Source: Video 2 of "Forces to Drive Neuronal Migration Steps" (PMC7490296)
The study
The review covers the mechanical forces that migrating neurons use to move. These neurons have a long leading process tipped by a motile growth cone, and a cell body that follows. The authors discuss work using traction force microscopy, live imaging and loss-of-function tests.

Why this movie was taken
To look at actin inside the growth cone at the tip of the leading process of one migrating olfactory interneuron. The cell carries HaloTag-actin, imaged as fluorescent speckles: bright spots that mark labelled actin and can be followed over time. No drug treatment or mutation is mentioned, and the text does not state the species. Single greyscale panel, one fluorescence channel; brighter means more labelled actin. One frame every 3 s for 42 s (15 frames), with the clock printed at top right. Scale bar 5 µm.

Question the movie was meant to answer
Do the actin speckles in the growth cone move over time, and if so, in which direction and how uniformly?

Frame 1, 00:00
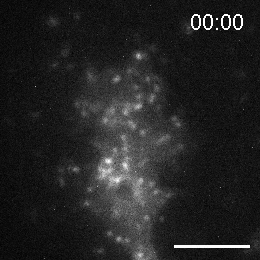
The growth cone pulls at the front of this migrating interneuron's leading process, while the cell body follows behind, out of view. In growth cones generally, actin filaments assemble against the leading-edge membrane and are disassembled further back. Polymerization pushing on the membrane, together with myosin II contraction, drives the network rearward. Work on these neurons indicates that a clutch, in which shootin1b couples actin to the adhesion molecule L1-CAM, transmits part of that flow to the substrate as traction. Because only some of the actin carries a visible label, HaloTag-actin built into filaments appears as discrete speckles that should travel with the network, whereas free subunits diffuse too fast to resolve and add haze. Tracking speckles every 3 s therefore tests whether the network moves, which way, and how uniformly.

At this moment the growth cone is spread several micrometres wide beyond its narrow neck. Separate speckles dot its distal part, some paired or in short rows that may lie along bundles. The brightest actin clusters sit further back, toward the neck, where the haze is also stronger, probably from thicker cytoplasm with more free actin. Faint spots beyond the main body may mark thin protrusions. One frame cannot reveal flow, so direction and speed remain open.

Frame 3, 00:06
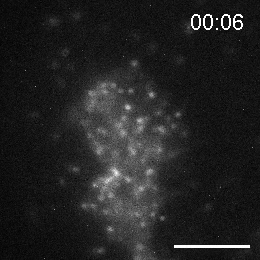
The actin network in the growth cone is flowing rearward, toward the neck. In the middle of the growth cone, a pair of HaloTag-actin speckles keeps its spacing as it shifts back about half a micrometre between 00:03 and 00:06, which fits a connected network carrying its labelled subunits better than freely diffusing actin. The brightest cluster near the neck also appears to slip back while rearranging into an oblique strand. Myosin II could be gathering filaments there, but this label cannot show that.

From 00:03 to 00:06, the front and middle of the network move at a similar speed, roughly 10–11 µm/min, while actin at the base moves only about 3–4 µm/min. At the tip, the speckle present at 00:03 pulls back nearly 0.6 µm by 00:06. It is probably a newcomer that replaced the foremost speckle of 00:00, as expected if filaments keep assembling there. Many other speckles appear or vanish between frames through filament turnover or focus changes, so matches remain tentative.

Several spots outside the growth cone stay put, ruling out stage drift. They are more likely label stuck to the substrate than the thin protrusions I suggested earlier.

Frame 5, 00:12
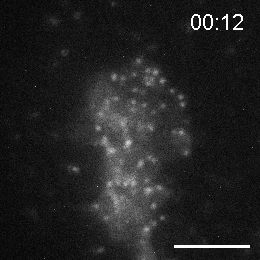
The growth cone is spreading on one front flank while the network behind it flows rearward more slowly than before. New HaloTag-actin speckles form an arc along the front and that flank by 00:12, and the flank's margin moves outward by more than 1 µm, as expected if fresh filaments assemble against an advancing membrane; a focus shift could contribute. Several distal speckles move back together by about 0.4 µm between 00:09 and 00:12, near 8 µm/min, down from 10–11 µm/min between 00:03 and 00:06. Stronger clutch coupling could slow the flow and let the edge advance, but nothing here reports it.

The flow is not uniform. A speckle near the neck covers only about 0.4 µm over six seconds, suggesting slower transport where the network is probably disassembled or more strongly held. On the opposite flank, a margin speckle moves inward by about 0.7 µm and the distal row is replaced by haze, so this side is probably being drawn in or losing substrate contact while the other advances.

The oblique strand I linked to possible myosin gathering has broken into separate spots, so sustained contraction there now has less support.

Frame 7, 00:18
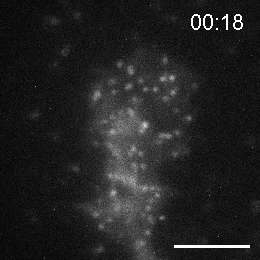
The growth cone's actin is flowing centripetally rather than simply straight back. The foremost HaloTag-actin speckle of 00:12 retreats about 0.8 µm in six seconds, and speckles along the front arc move both rearward and toward the midline at roughly 7–9 µm/min, in near-parallel steps. Farther back on that flank, two margin structures move almost sideways, inward by about 0.8 µm. Such motion fits a network moving away from the nearest edge, driven by peripheral assembly and perhaps myosin pulling.

Fresh speckles appear near the front by 00:15, including a pair that then moves back together, so assembly probably keeps replacing the departing network. The flank bearing the arc keeps spreading, its actin haze nearly tripling by 00:18, so assembly there outruns the flow. The opposite flank still narrows by about 0.5–1 µm even though speckles return to it, which supports my suggestion that this side is being drawn in.

Near the neck, one edge speckle stays put for six seconds; it may be anchored actin or substrate-stuck label. An oblique actin band crosses the base at 00:18, but one frame cannot show contraction.

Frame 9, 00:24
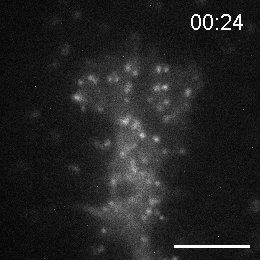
The growth cone is extending its opposite front flank while its actin keeps flowing rearward. By 00:21 new HaloTag-actin speckles appear at that front corner, and by 00:24 speckled cytoplasm lies roughly 1 µm beyond the old margin, probably through local assembly outpacing retrograde flow. Meanwhile the bright speckle that had marked this margin probably moves back about 0.9 µm in six seconds. Just behind the widened front, the same side narrows as haze withdraws, so my idea of inward drawing fits this waist but not the front.

On the other front flank, two neighbouring speckle pairs keep their arrangement as they shift about 0.75 µm backward and inward, near 7.5 µm/min, across both intervals. This strongly supports a connected network carrying them together. A bright central speckle retreats slightly more slowly and nearly straight back.

The oblique band at the base breaks up by 00:21, giving no evidence of sustained contraction. The fixed speckle near the neck still has not moved.

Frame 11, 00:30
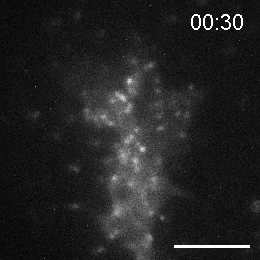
The growth cone's actin flow has sped up, and the front flank that had spread is now withdrawing. On that flank, the rear of the two speckle pairs moves back about 0.7 µm by 00:27, twice its 00:18–00:21 step, and a margin speckle beside it covers about 0.7–0.8 µm in each 3 s step. The front as a whole rises from 7–9 µm/min to about 12–14 µm/min, and the middle of the growth cone to about 11 µm/min, with no comparable rise near the neck. Weaker clutch coupling, stronger pulling or faster assembly could each do this. As the flow quickens, that flank loses over half of its actin haze and its front edge falls back, as expected if flow outpaces assembly there.

On the opposite flank, HaloTag-actin speckles converge on the midline, leaving only faint haze at the corner that had just extended, so assembly there probably no longer keeps pace either. New speckles instead appear at the central tip, suggesting assembly has shifted there. Near the base, a tapering side protrusion fades, probably by retraction, though a focus change could contribute, and a faint strand shows on the other side by 00:30. The fixed edge speckle stays put.

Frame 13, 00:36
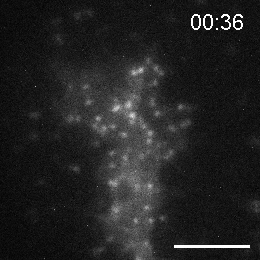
The growth cone is concentrating its front assembly at the central tip while one front flank finishes withdrawing and the older network keeps flowing rearward. At the tip, a small loop of HaloTag-actin speckles, visible by 00:33, shifts back together about 0.5 µm by 00:36, near 10 µm/min. Another speckle appears ahead of it, as expected if filaments keep assembling at the membrane.

The flank that had held the two speckle pairs has lost nearly all its forward actin by 00:33, its front margin drawing in by roughly 2 µm. A speckle at its remaining margin moves about 1 µm inward and back, then only 0.5 µm, and the front overall eases to about 10 µm/min. The fast flow was therefore a transient; variable clutch engagement could explain this. On the opposite flank, new speckles reach roughly 1 µm beyond the old margin, so the local drop in assembly I proposed was brief at most, unless focus hid actin there.

A spot that appeared off the base at 00:30 shifts about 0.6 µm toward the cell by 00:33, where it joins a thin strand, then disappears, so it was probably actin in a filopodium, perhaps the side protrusion that had faded. The fixed edge speckle stays put.

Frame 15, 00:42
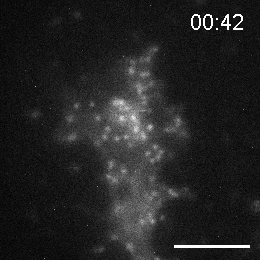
The growth cone's actin network keeps flowing toward the neck through the last frame, and actin is building up where the flow converges. A dense patch forms behind the central tip by 00:39, about a third brighter than the same region at 00:36, as speckles from the opposite flank stream inward. Three bright HaloTag-actin speckles entering it hold their triangular arrangement while shifting back about 0.75–0.95 µm in six seconds, again consistent with one connected network. The patch may reflect compression of filaments, though thickness could add to it. The front as a whole moves near 10 µm/min, whereas a bright spot near the neck barely shifts.

At the tip, a thin strand grows about 0.7 µm beyond the old front, probably a bundle assembling faster than it is drawn back. The opposite front corner loses its haze as its speckles withdraw, but the flank just behind it fills and stays extended, so that side has moved its spread rearward rather than collapsed.

A side projection brightens near the base at 00:39, where a faint strand had shown at 00:30, so it is probably a filopodium regaining label or focus. The fixed edge speckle never moved, so drift cannot explain the flow. The movie shows consistently rearward, often inward flow with uneven speed; it cannot measure clutch engagement or traction.

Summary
The growth cone at the tip of this neuron's leading process runs an actin treadmill. Filaments probably assemble at the front membrane, and the network is carried back toward the neck. In other work on these neurons, shootin1b and L1-CAM couple this flow to the substrate to produce traction (PMC11790904).

Here, HaloTag-actin speckles shift rearward at about 10–11 µm/min from 00:03–00:06. Flow at the front then slows to about 6–9 µm/min until 00:24, while one front flank spreads. From 00:24–00:30 it rises to about 12–14 µm/min, and by 00:33 that flank has withdrawn. Afterwards the front eases to about 10 µm/min. Actin near the neck mostly moves at 2–5 µm/min.

The edge is restless. The opposite flank draws in until 00:21, then its front corner widens by 00:24, fades by 00:30, returns by 00:36 and fades again, while the flank behind that corner stays extended. By 00:39–00:42 a dense actin patch has formed behind the central tip, and a thin strand extends from it.

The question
Yes, the speckles move, mainly rearward toward the neck and often inward from the flanks. The movie answers direction clearly and uniformity partly. The best evidence is the paired speckles at 00:18–00:27 and the triplet at 00:36–00:42, which keep their arrangement as they move. A spot beside the neck and several off the cell stay fixed, so stage drift is not the cause.

Motion is locally coherent but uneven in two ways: it is fastest at the front and slowest near the neck, and front speed roughly doubles for a few seconds in mid-movie. Speckle turnover, focus changes and 3 s sampling make exact speeds uncertain, especially in the first seconds and near the neck. Neither clutch coupling nor traction was measured.

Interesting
The front gains little ground overall, although flow at the measured speeds would carry actin several micrometres in 42 s. One flank spreads while flow is slower and withdraws when it quickens, as if assembly and flow were closely matched. In hippocampal axonal growth cones on laminin, flow averaged only 2.3 µm/min (PMC6080949), so coupling here may be weak. I am sure of the speed change and unsure of its cause. Longer imaging with a membrane marker and traction force microscopy, with and without shootin1b, would test this.

Flow slows toward the neck, yet the bright cluster there at 00:00 loses almost half its intensity by 00:42, while actin builds up farther forward where flow converges. In Aplysia growth cones, depolymerization is spread through the whole peripheral region (PMC3281045), so filaments may be lost along the way here too, although thickness and focus confuse brightness. Faster single-speckle lifetime imaging, with cofilin or myosin II inhibited, could separate disassembly from reduced pulling.

A rounded, actin-poor area about 1 µm wide near the base stays in nearly the same place, clearest from 00:21 to 00:39 and faint around 00:09–00:15 and at 00:42. It is not carried along with the front's flow, so it is probably not a gap in the moving network. It could be an organelle or vacuole excluding actin, or a thin region; I am unsure. Co-imaging membrane, endosome and microtubule markers in three dimensions would tell.

